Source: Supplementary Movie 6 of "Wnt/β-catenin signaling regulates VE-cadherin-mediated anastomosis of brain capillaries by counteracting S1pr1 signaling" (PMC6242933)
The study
The authors film growing hindbrain capillaries, called central arteries (CtAs), in living, anaesthetised zebrafish embryos. They block Wnt signalling with a drug (IWR-1) or genetically in endothelial cells, and test what it does in brain vessel development.

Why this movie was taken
It is the control for the IWR-1 experiment, an otherwise wild-type embryo given only the solvent DMSO at 26 hours post fertilization (hpf). It is a zoom of Movie 5, which starts at around 32 hpf, and follows two CtA sprouts; no label in the frames marks which two. The single grey channel is Lifeact-GFP from Tg(fli1a:lifeact-GFP), which shows the actin cytoskeleton of endothelial cells. Dorsal view, anterior to the left. Confocal stacks were taken every 15 min; 34 frames would span about 8 h if none were dropped. A scale bar (lower left) and a clock (lower right) are printed but too small to read reliably.

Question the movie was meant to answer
How do the shape, protrusions and connections of brain capillary sprouts change over time in a control embryo?

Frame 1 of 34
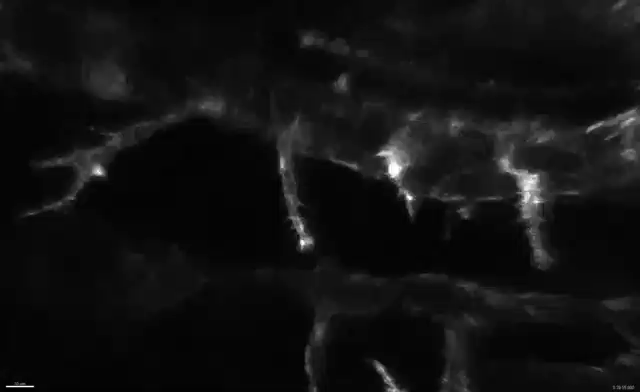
Hindbrain capillaries are being built here by endothelial sprouting. In zebrafish, central arteries (CtAs) bud from the paired primordial hindbrain channels, veins running along the brain's underside, and invade neural tissue from about 32 hpf, growing toward the midline basilar artery (PMC4456509). An actin-rich tip cell leads each one and follower cells form the stalk. The sprouts later join that artery or neighbouring CtAs, gain lumens and carry blood. Neural VEGF drives this growth, and Wnt/β-catenin signalling in endothelial cells supports brain vessel development. IWR-1 blocks that pathway by stabilising Axin, so this DMSO embryo provides the baseline for sprout shape, protrusions and connections.

The CtAs are in early outgrowth and at uneven stages. Several extend from one long, faint vessel, most likely a hindbrain channel, toward a second one, most likely the basilar artery, and their tips still end blindly. One sprout is slender with an actin-rich tip, the next posteriorly is a short bud with a thin leading process, and the most posterior is thick. The anterior one has already forked. Lifeact-GFP is stronger in most sprouts than in the parent vessel, consistent with active actin remodelling. Fine straight lines beside the thick sprout follow the parent vessel's margin and are probably actin in its wall. Across the midline, two paler vessels already reach the artery; they may be early CtAs or the channel-to-artery links known to form outside the brain tissue by this age (PMC4456509).

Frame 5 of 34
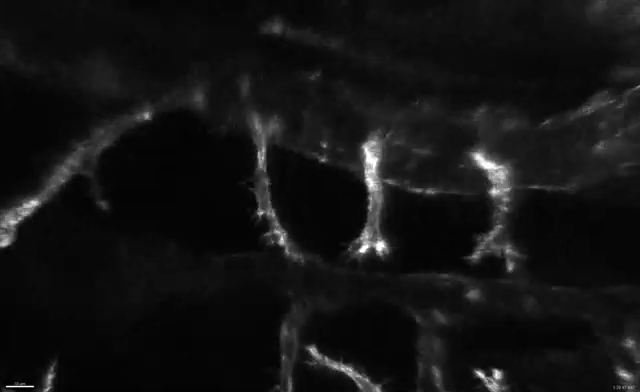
The tip cells have moved from simple extension to exploring in several directions, probably steered by small Rac/Cdc42-type bursts of actin assembly that read local guidance cues. The short bud lengthens fastest, turning its thin process into a continuous stalk with a forked, Lifeact-rich tip. The most posterior sprout gains little ground and instead splits its blunt end into two spiky arms. Without a nuclear or junctional marker, each fork could be one tip cell with two protrusions or two cells.

The slender sprout loses its bright tip spot and curves posteriorly to the edge of the presumed basilar artery. This may be first contact, but the two could lie at different depths. The anterior sprout withdraws one fork arm while the other advances and thickens, and a fine new side branch emerges medially, so protrusions are being selected.

This resembles older hindbrain capillaries, where tip cells first extend and retract protrusions in various directions before heading for a target (PMC12702683).

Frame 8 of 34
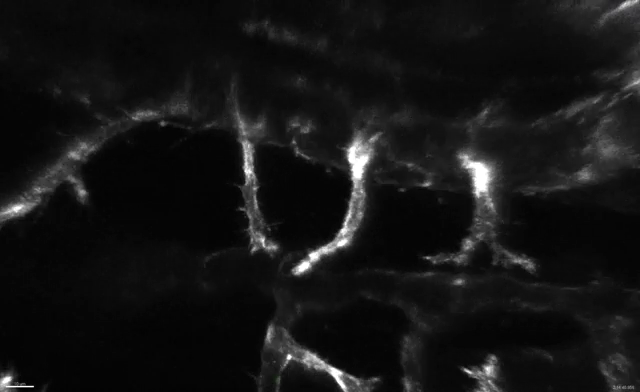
Over about 45 minutes the tip cells go from sampling directions to committing. The middle sprout resolves its fork: its anterior arm takes over, the other is absorbed, and the whole sprout bends toward its slender neighbour while staying rich in Lifeact. A faint link briefly spans the two tips but is gone now, so it was probably filopodial touching without a stable junction. The middle tip has moved on to the basilar artery's edge. The slender sprout has drawn back and splayed its tip, so the first contact I suggested earlier did not hold.

The posterior sprout keeps both arms, which spread in opposite directions along the artery, perhaps seeking neighbours as well as the artery. The anterior side branch, spiky at first, has shortened.

Across the midline, a once-free tip meets the side of a neighbouring vessel and now forms a broad, actin-rich joint. This is probably anastomosis, where VE-cadherin junctions typically stabilise contact, though neither junctions nor flow are visible here.

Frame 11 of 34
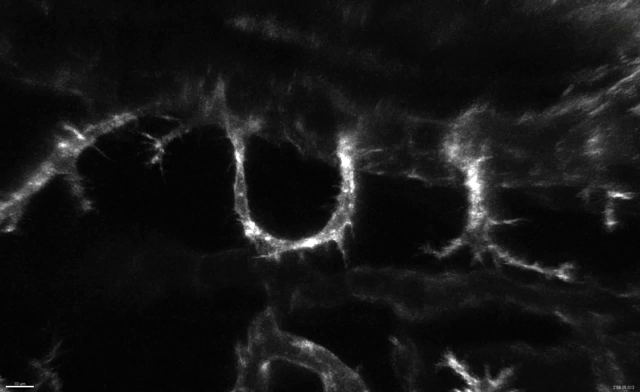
The slender and middle CtAs have joined each other, turning two blind sprouts into one continuous arcade. Their tips meet first through a narrow link, which then thickens into an actin-rich bridge that keeps its place over later frames, unlike the earlier fleeting touch. In zebrafish trunk vessels, tip contact makes a new VE-cadherin junction that actin-driven protrusions lengthen (PMC6119192), and that probably happens here. The bridge also smooths and draws away from the presumed basilar artery, perhaps under actomyosin tension, so the middle tip's earlier arrival at that artery was not a lasting attachment.

Joining does not end exploration: the middle sprout's bend sends out one fine process, loses it, then grows a spike toward the artery. The posterior sprout favours its posterior arm, which lengthens while the anterior arm shortens slightly; beyond it, the spiky process of a more posterior CtA comes into view. A new spiky tip also emerges between the anterior and slender sprouts.

Across the midline, the fused vessel broadens into a paler arch with brighter margins, suggesting but not proving lumen opening. The paler vessel just posterior to it starts to narrow where it meets the basilar artery.

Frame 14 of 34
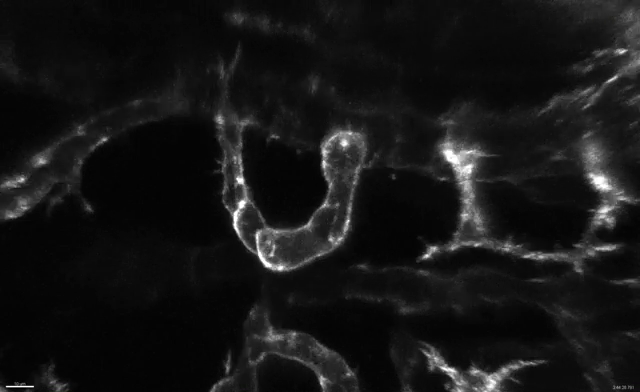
The joined CtA arcade abruptly inflates, most likely because a lumen opens through it. It remains a dense, spiky cord for the first two intervals, with a small bulge under the bridge as the only possible forerunner. Within the next 15 minutes, the middle limb nearly doubles in width and, with the bridge, becomes smooth, with a thin Lifeact-rich outline, a dim interior and almost no filopodia. In other zebrafish vessels, blood pressure pushes apical membrane out as inverse blebs, which local actomyosin retracts (PMC7603353); that would fit this speed, though cell swelling is possible and flow is not visible. The middle limb's base, until now a dense root on the hindbrain channel, rounds into a smooth knob, so its link to that vein may be closing. The slender limb stays narrower and keeps some spikes; curved boundaries separate an oval pocket in its lower part from the bridge, so the lumen may not yet be continuous.

The posterior sprout's posterior arm meets the more posterior CtA and holds that link, building a second arcade, while its anterior arm remains free. The new tip between the anterior and slender sprouts retracts. The anterior CtA shows two bright margins around a paler core, perhaps its own lumen.

Across the midline, the paler vessel shrinks from a broad band to a thin thread at the basilar artery, probably pruning.

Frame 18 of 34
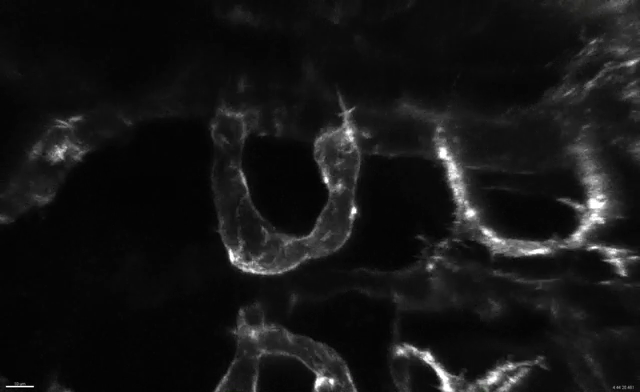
The first CtA arcade becomes an almost continuous tube, though not an even one. The slender limb swells within the first 15 minutes, losing its side spikes, gaining the same thin Lifeact outline as its partner and reaching nearly twice its width as a cord. The middle limb keeps a waist beneath its rounded knob, which is about half again as wide. The curved boundary between the limbs collapses to an oblique actin-rich patch, which then lies along the outer bend. This suggests that separate lumens met and the septum opened, at least for now, probably through junction rearrangement, though flow is still not visible. Inflation does not end protrusion: a spiky process grows from the knob toward the presumed hindbrain channel.

The second arcade follows behind. Its bridge thickens and its corners round into a smooth U, probably as cells and actin are drawn along the new path, but most of it remains a dense, Lifeact-rich cord. The posterior sprout's free anterior arm swings to the basilar artery's edge and thins into a faint link, so it may touch the artery without yet forming a stable connection.

The anterior CtA broadens and dims, and its side branches disappear. Across the midline, only a thread still joins the regressing vessel to the artery.

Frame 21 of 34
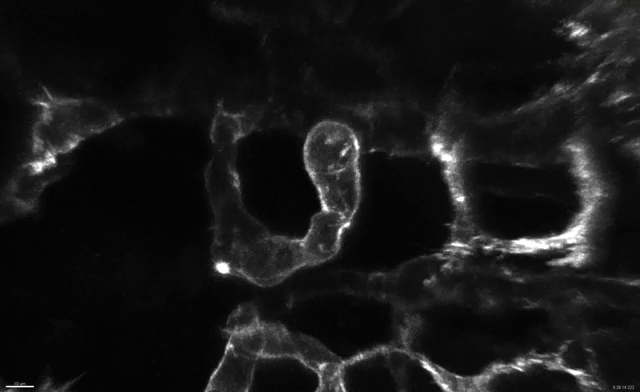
The first arcade is still remodelling, and its lumen is probably under uneven pressure. The middle limb's knob near the presumed hindbrain channel balloons by about a third into a smooth bulb and loses its spiky process. The limb below it widens too, and the waist moves toward the bridge, where oblique Lifeact-rich lines cross it. These lines may be junctions or folds restricting fluid. The rounded end looks blind, although its link to the channel could lie at another depth. The slender limb narrows by about a quarter in the first interval, then refills. At its bend, the actin patch condenses into a compact spot, perhaps a shrinking junction.

Across the midline, a CtA sends a spiky process anteriorly, past the thread left by the regressing vessel, and within two intervals joins the neighbouring fused vessel, a new probable anastomosis. New CtA links are thus forming where a basilar artery link is fading.

The second arcade's bridge straightens but stays dense. Its anterior corner keeps a spiky contact with the basilar artery's edge, strengthening the case for attachment there, while the posterior side process shortens to a stub, so some protrusions are still being pruned. The anterior CtA, after broadening, gathers dense actin and puts out new spikes.

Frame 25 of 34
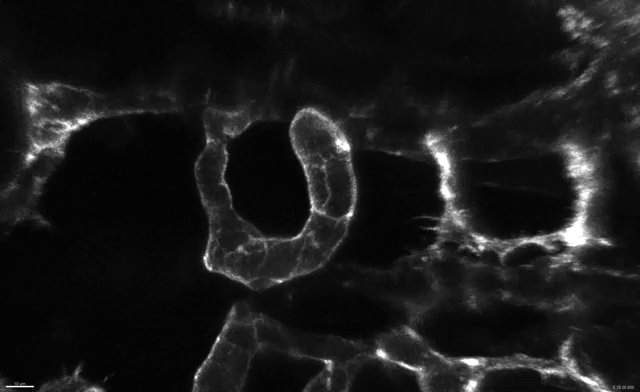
The middle limb and bridge even out into one broad tube, so the waist was a temporary restriction, but the slender limb stays only about 60% as wide. The waist opens within the first 15 minutes; a curved Lifeact boundary then caps the bridge at the slender limb's bend as a rounded bulge and is lost over the next two intervals, while the blind-looking bulb slims last. The boundary resembles the one seen when the arcade first inflated, so the septum there may close again after opening. These swellings fit pressurised fluid in a lumen whose walls and junctions yield unevenly, though flow remains unseen. Fine Lifeact lines now run both around and along the wall, probably marking cell borders of a multicellular tube. The compact spot spreads into a line at the bend, so it was not simply a shrinking junction.

The second arcade stays dense and exploratory. Its bridge thins, its anterior corner extends new filopodia, and short strands now link it to the presumed basilar artery around rounded gaps, suggesting multiple contacts at that edge. The anterior CtA starts a new short branch toward the midline.

Across the midline, the new anastomosis thickens from a thin arch into a broader segment with a paler interior, possibly early lumen opening.

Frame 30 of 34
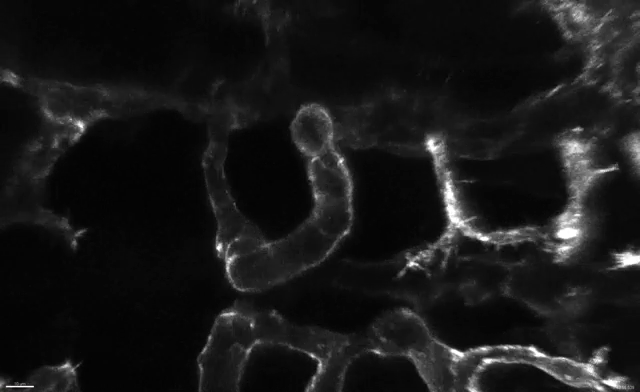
The first arcade becomes compartmentalised again, so its lumen is probably still not one stable channel. At the slender limb's bend, a bright curved Lifeact boundary returns within the first interval or two and this time persists, capping the bridge with a rounded end while the slender limb narrows by about a quarter. The septum there had therefore not opened for good. At the middle limb's blind-looking end, actin gathers across a neck, which pinches in most clearly in the last interval and leaves a near-spherical bulb. Junctional rings or actomyosin constriction may be trapping fluid in pockets, with the narrow limb partly deflating; flow remains unseen.

The second arcade loses the strands I took for multiple artery contacts, so most were transient or overlaps in depth. Its anterior corner grows a branched, spiky process along the presumed artery instead, and the bridge shows two parallel actin lines, either early walls or paired cells. The anterior CtA's new branch lengthens toward the midline and ends in spikes, so sprouting restarts beside older vessels.

Across the midline, the new anastomosis gains two bright margins around a paler core, strengthening the case for a lumen.

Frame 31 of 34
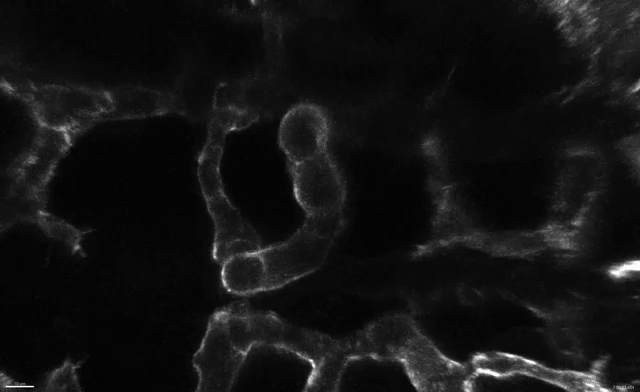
The second arcade now appears to inflate, repeating the first arcade's abrupt change. Within 15 minutes its dense, Lifeact-rich cord becomes a wider, dim vessel: the bridge broadens between two faint margins, the limbs pale, and most spikes disappear, including the branched process at the anterior corner, now a single smoother taper. Fluid entering a new lumen would stretch the cells and spread their cortical actin thinly. This favours early walls over paired cells for the parallel lines I saw before. A depth shift may add to the dimming, since the presumed hindbrain channel fades too, but it would not readily explain the broader bridge.

In the first arcade, the pinched neck reopens and the bulb merges into a broader limb, leaving only a faint line across it. That constriction was temporary, as the earlier waist was. The curved boundary at the slender limb's bend now forms a complete ring, probably a junction or cell border seen around the tube. The slender limb stays narrow, so the two limbs may still not share an open lumen.

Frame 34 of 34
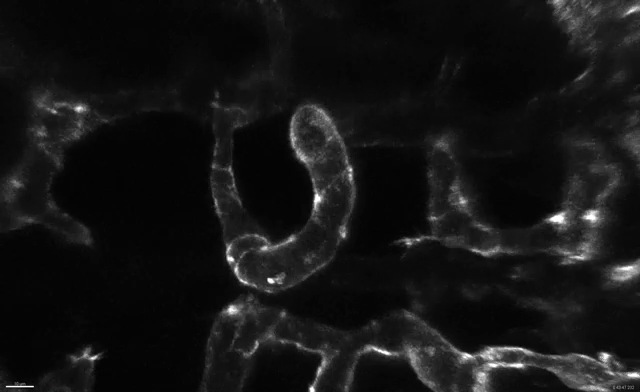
The second arcade keeps opening, but unevenly and in steps. Its anterior limb widens further as a rounded, Lifeact-edged pocket forms at the anterior corner, while the bridge first tapers toward the posterior corner. In the last interval the pocket gives way to a limb crossed by fine lines, and the bridge regains two margins around a dim core. The posterior limb also becomes pale between brighter edges. The hindbrain channel regains nearly all its earlier signal while the arcade stays dim, so a depth shift alone does not explain the paling. Separate fluid pockets are probably enlarging and joining, though flow is not visible. Dense actin at the posterior corner may mark junctions being rebuilt. The anterior corner, after briefly losing its process, sends out a spiky one again, so exploration continues during lumen formation.

In the first arcade, the ring at the slender limb's bend disappears within 15 minutes, then curved boundaries return as overlapping rounded caps. This suggests a repeatedly remodelled junction; in zebrafish trunk vessels, F-actin-rich junctional protrusions oscillate and make double junctions as cells rearrange (PMC6119192). The slender limb pinches, then evens out, while the middle limb's end still looks blind. A compact actin clump appears in the bridge; its function is unclear.

The anterior CtA's free tip loses its spikes and becomes blunt, suggesting paused exploration.

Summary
Hindbrain capillaries form as actin-rich endothelial tip cells invade neural tissue, test contacts, join, and then probably hollow into tubes. Times are from frame 1 (a little after 32 hpf); the clock advances 15 min per frame. At 0 h, CtAs were blind sprouts at uneven stages. During the first 1.75 h, tips forked and made brief contacts, keeping some arms and withdrawing others. By 2.5 h, the slender and middle CtAs had joined into an arcade. By 3.25 h, the middle limb and bridge had swollen into a smooth, thin-walled vessel while the posterior sprout had joined another CtA. The slender limb followed, so by 4.25 h the first arcade was nearly continuous but uneven in width. It later formed shifting waists, a bulb and recurring internal boundaries, and its slender limb narrowed, suggesting an unstable lumen. The second arcade stayed a dense, spiky cord until 7.25 h, then widened in steps through 8.25 h. Across the midline, other CtAs also joined and widened, while an older link to the basilar artery shrank to a thread between about 2.25 and 3 h.

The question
In this control, sprouts change from narrow and spiky, to forked and selective, to joined cords, then wide, smooth vessels. Protrusions are mostly transient, decline sharply as a vessel widens, and persist or restart at free corners and ends. Early touches fail; lasting links form with neighbouring CtAs, at least one older basilar artery link regresses, and new attachment to that artery remains uncertain. The movie answers clearly for shape and protrusions (frames 1–18 and 30–34) and partly for connections (frames 8–14). Lumens are inferred from dim interiors, and junctions, flow and depth are not resolved. The two intended sprouts are unmarked, probably the slender and middle CtAs. One control alone cannot show what Wnt signalling contributes.

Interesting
First, the joined arcade repeatedly divides. Boundaries return at the slender limb's bend (frames 14, 23, 26–31 and 33–34), and a bulb pinches off at frame 30, then remerges by frame 31. Separate lumens may be meeting at remodelling junctions. I am moderately sure of compartments, less of the cause. Image VE-cadherin or ZO-1 with an apical marker and a blood-plasma dye.

Second, the middle limb's base rounds off as the arcade inflates and looks blind through frame 34, although the limb stays wide. In the longer, wider Movie 5 this end later tapers, grows spikes and extends, like a free tip. It has probably disconnected from its parent vein, although depth overlap is not excluded. Inspect the original z-stacks and inject dye; if the vein link is gone, test whether fluid enters from the other limb.

Third, the first arcade inflates 1–1.25 h after joining, but the second takes about 4.75 h, well beyond the average of under 2 h given for Movie 5. Access to pressurised blood, rather than joining itself, may set the timing. The delay is fairly clear, the cause a guess. Compare many arcades, with heartbeat reversibly stopped or upstream flow blocked, while tracking dye entry.

